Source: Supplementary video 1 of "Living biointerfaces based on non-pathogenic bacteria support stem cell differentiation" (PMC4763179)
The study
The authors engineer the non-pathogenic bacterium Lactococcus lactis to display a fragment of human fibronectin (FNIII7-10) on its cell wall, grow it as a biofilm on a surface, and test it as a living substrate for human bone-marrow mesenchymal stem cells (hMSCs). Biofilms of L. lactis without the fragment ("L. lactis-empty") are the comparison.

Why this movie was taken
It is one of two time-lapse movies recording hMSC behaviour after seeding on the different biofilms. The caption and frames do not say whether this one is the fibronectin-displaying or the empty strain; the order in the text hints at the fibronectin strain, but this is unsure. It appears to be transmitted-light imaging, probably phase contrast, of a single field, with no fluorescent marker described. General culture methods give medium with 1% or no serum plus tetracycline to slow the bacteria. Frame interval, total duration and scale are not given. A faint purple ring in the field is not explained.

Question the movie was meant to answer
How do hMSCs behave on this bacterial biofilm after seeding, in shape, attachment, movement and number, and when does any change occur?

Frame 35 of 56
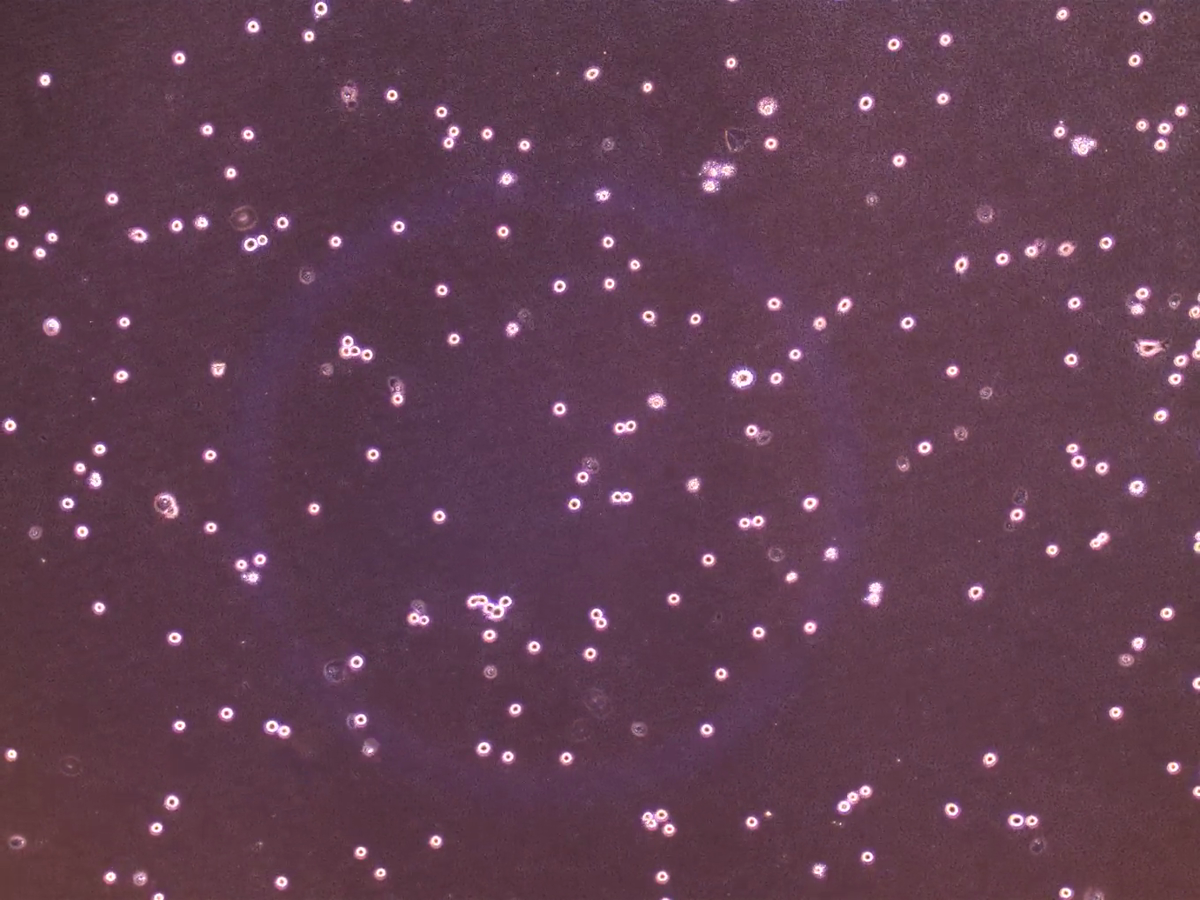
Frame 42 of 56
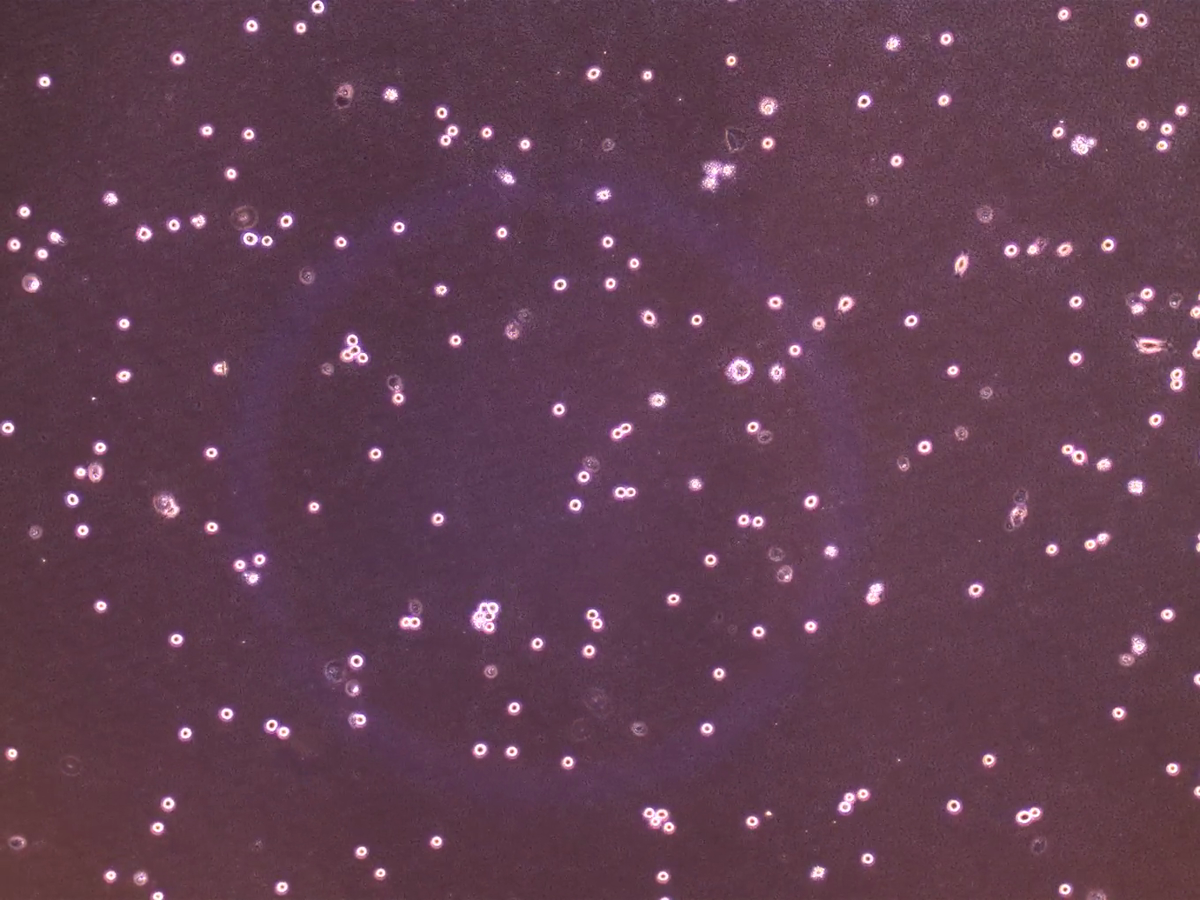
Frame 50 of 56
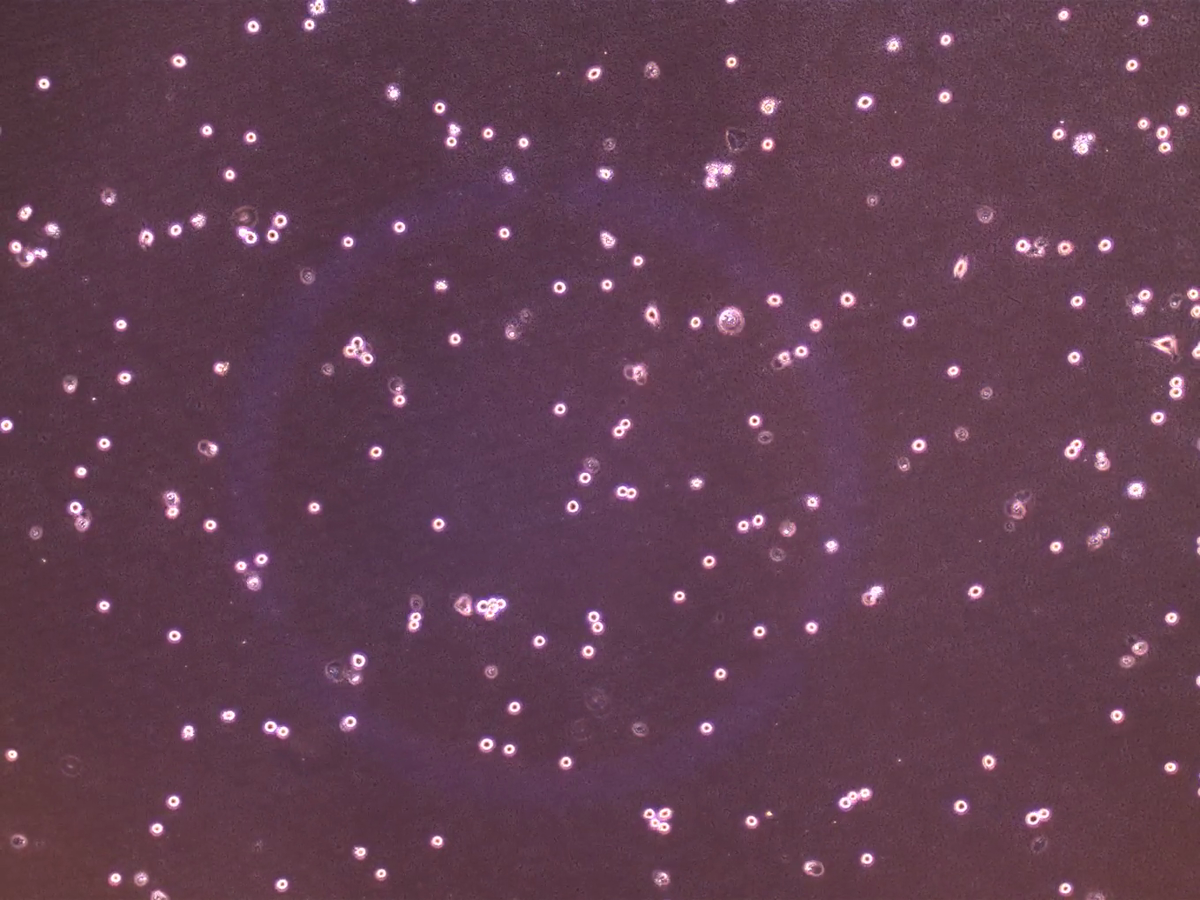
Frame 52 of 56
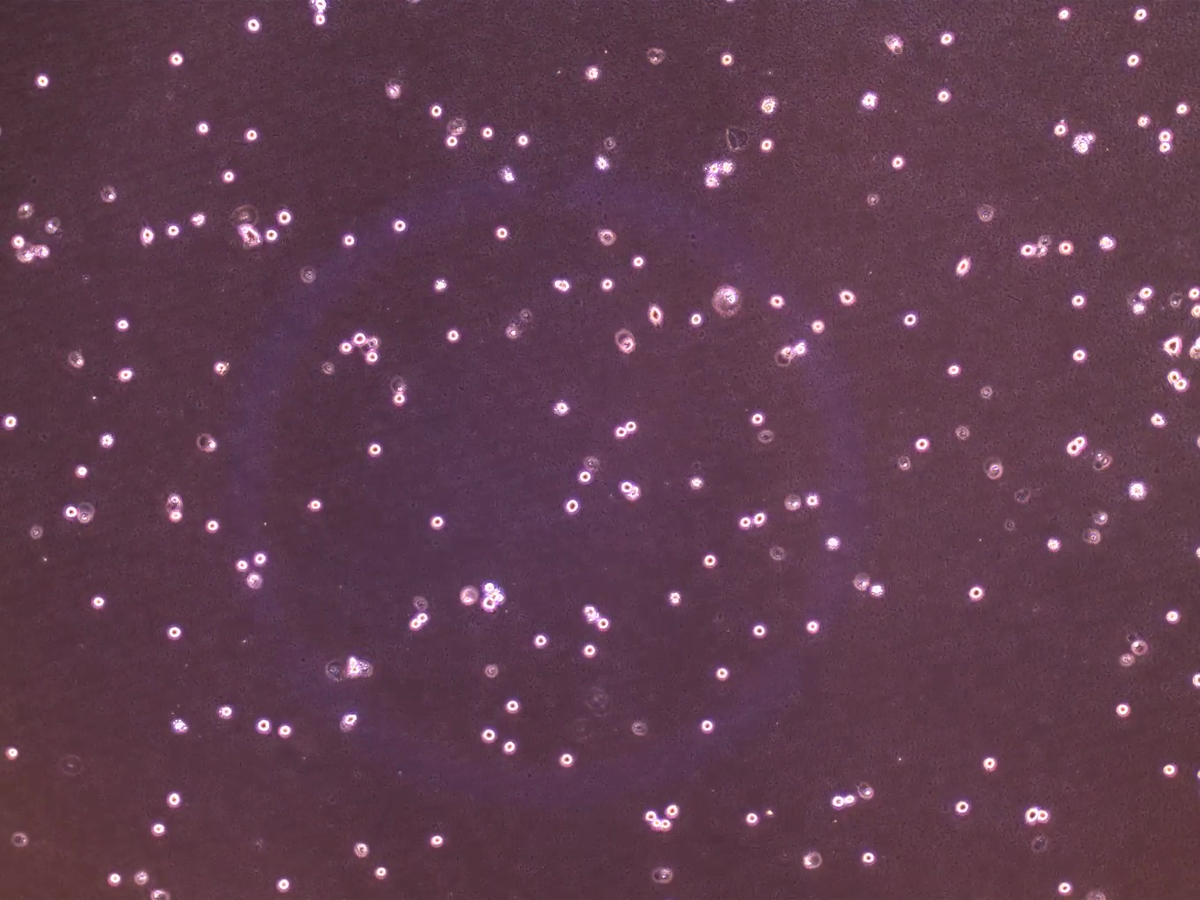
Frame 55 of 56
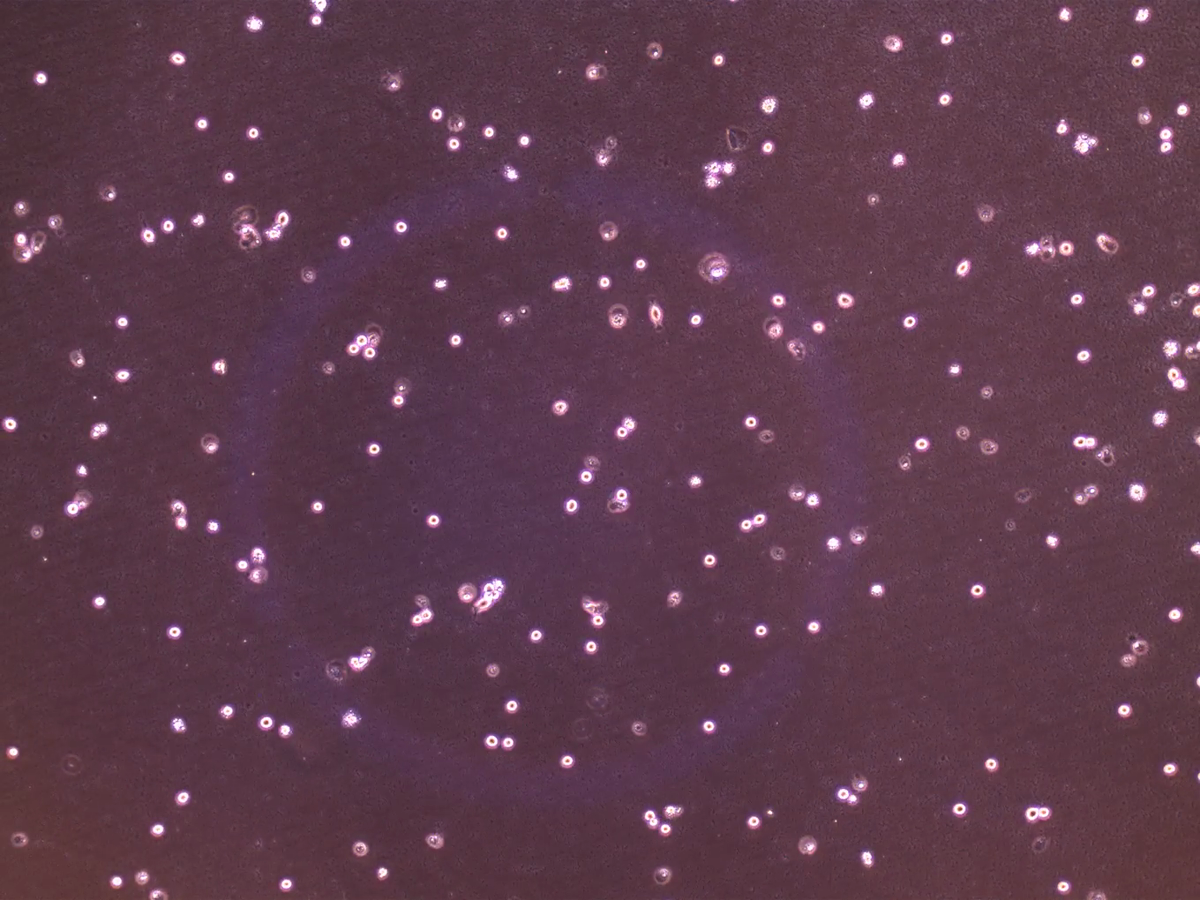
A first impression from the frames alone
Held cells come loose once they balloon, and drift the same way as the early current. Frames: the largest cell keeps almost the same position from about frame 9 to 34 while smooth, and moves little while scalloped. After swelling into a pale-rimmed disc (frames 48-50), it travels several round-cell diameters by frame 55. The knobbly cell below it does the same once it becomes a disc, and a granular neighbour shifts less in a similar direction. This is roughly the direction of the frame 1-6 drift. Bright round cells and the pointed cell nearby stay put, so stage movement is unlikely. Inference: a weak current or slope acts throughout, and smooth cells resist it through a hold that is lost when the cortex fails. This strengthens the capture reading over a slackening current and makes a live cortex or surface receptors part of the hold. A swollen cell also feels more drag and the last gaps were probably longer, so loss of bonds is not proven.

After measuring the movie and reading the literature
Freshly swollen stem cells drift one way
In one movie of stem cells on a bacterial film lacking the added fibronectin fragment, 12 of 23 settled round cells seen to blister or swell then shifted toward the same side as the drift after seeding and none the opposite way, while unchanged neighbours showed almost no net drift; why they moved was not tested.

Stem cells seeded on this film settle as round cells; some later blister and swell. The supplement identifies the film as the empty strain, without the fibronectin fragment. Do settled cells come loose when they balloon, and follow the early drift?

What cannot be answered comes first. The file has no tracer for flow, no viability dye, no adhesion measurement and no inert beads. Loss of hold, death and a current are inferences. The fibronectin movie offers no clear comparable cells, so this is one field of one movie.

The movement is seen, in part of the cells. Of 23 cells followed from smooth to blistered or pale, 12 then moved more than 5 px up and none down. Smooth cells in exactly the same time windows predict about two up and one down. The result survives two other cutoffs and removal of five doubtful or influential tracks (8 of 19 up, none down). Large moves are fewer: 8 of 23 exceeded 10 px, five of them upward. Smaller shifts may be one-sided swelling. The largest cell went nearly 100 px after frame 49 and the granular cell about 90; one swollen cell passed an old remnant that stayed still. Early drift was also upward.

Several counts narrow the claim. Most changed cells, 15 of 23, moved 10 px or less. Of 23 cells already rough by frame 34, only four went up and two down later; of 19 old pale remnants none moved. The granular cell slipped about 45 px as blebbing began, then held for some 20 frames while blistered. At least one smooth cell moved far. So ballooning is neither sufficient nor necessary; a freshly changing cell is merely more likely to shift, and in one direction.

A weak hold giving way under a slight bias explains this best, but swelling alone, by changing drag or weight, is nearly as likely. Longer final gaps exist in both movies but do not explain it; nor does stage movement. A role for receptors or a live cortex is untested.

The source text calls the early drift random and says cells then adhere; the movie shows directional early drift and little spreading. Figs 3 and 4 show fixed cells only. The nearest paper opened reports adhesion loss in dying HeLa cells; ballooning after blebbing is also known. What remains new is small: a one-way shift of freshly changed, never-spread cells on a bacterial film.

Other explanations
1. Swelling itself: more drag, different buoyancy or easier rolling, with no bond loss; 0.35. For: the largest moves follow the disc stage, and rough but unswollen cells mostly stay (4 of 23 up). Against: the granular cell moved as blebbing began without growing. Needs size-matched beads; cannot be run. 
2. Centroid shift from one-sided swelling, or bleb-driven movement; 0.13. Could account for many 5-10 px moves, and 3 of the 8 moves above 10 px were not mainly upward. Cannot account for the 25-90 px cases seen by eye. 
3. Longer last gaps alone; 0.02. Gaps are longer but exactly time-matched smooth cells do not do this. 
4. Stage or focus; 0.02. Shifts small; 0 of 19 remnants moved. 
5. Chance or mislinking; 0.03. Survives cutoffs 0.7-0.8 and removal of 5 tracks, though only 2 of 19 then go beyond 10 px up.

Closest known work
Nearest: PMC12384366 (opened, passages): label-free HeLa imaging, blebbing and contraction in apoptosis, abrupt loss of adhesion structures in necrosis. Same: dying cells lose substrate contact. Differs: spread cells, drug or ethanol, no drift of loosened cells. 

PMC5216131 (opened, passages): blebbing that progresses to ballooning in secondary necrosis. Same shape sequence; no movement or adhesion in the passages. 

PMC11469072 (opened, passages): AFM of CD34+ cells on L. lactis films; adhesion to EMPTY films not different from glass and lower than to FN. Supports that a non-FN hold can exist; different cells, no dying cells. 

PMC10165398 (abstract only): partial adhesion loss triggers rounding; reverse causal order. 

LEFT AS NEW: only the one-way shift of freshly changed, never-spread cells on a bacterial film, in one movie. That dying cultured cells detach is established knowledge.

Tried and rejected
Stage motion: too small. Final time gaps as sole cause: rejected with exactly time-matched smooth cells, which replaced the looser frames 46-56 control. Ring-template tracker: loses changed cells late, and gave no net late drift, so it does not test the claim. First grouping with crowded cells gave mislinks; isolated-cell and event-aligned versions replaced it. In the isolated set, cells already rough at frame 49 showed no median upward shift (21 rough-to-rough, median dy +0.6, 6 up and 6 down). Early moves of 44-56 px by two pale objects (tracks 75, 76) were not checked by eye; if real, some pale objects did move early. PMC10698395 unavailable.

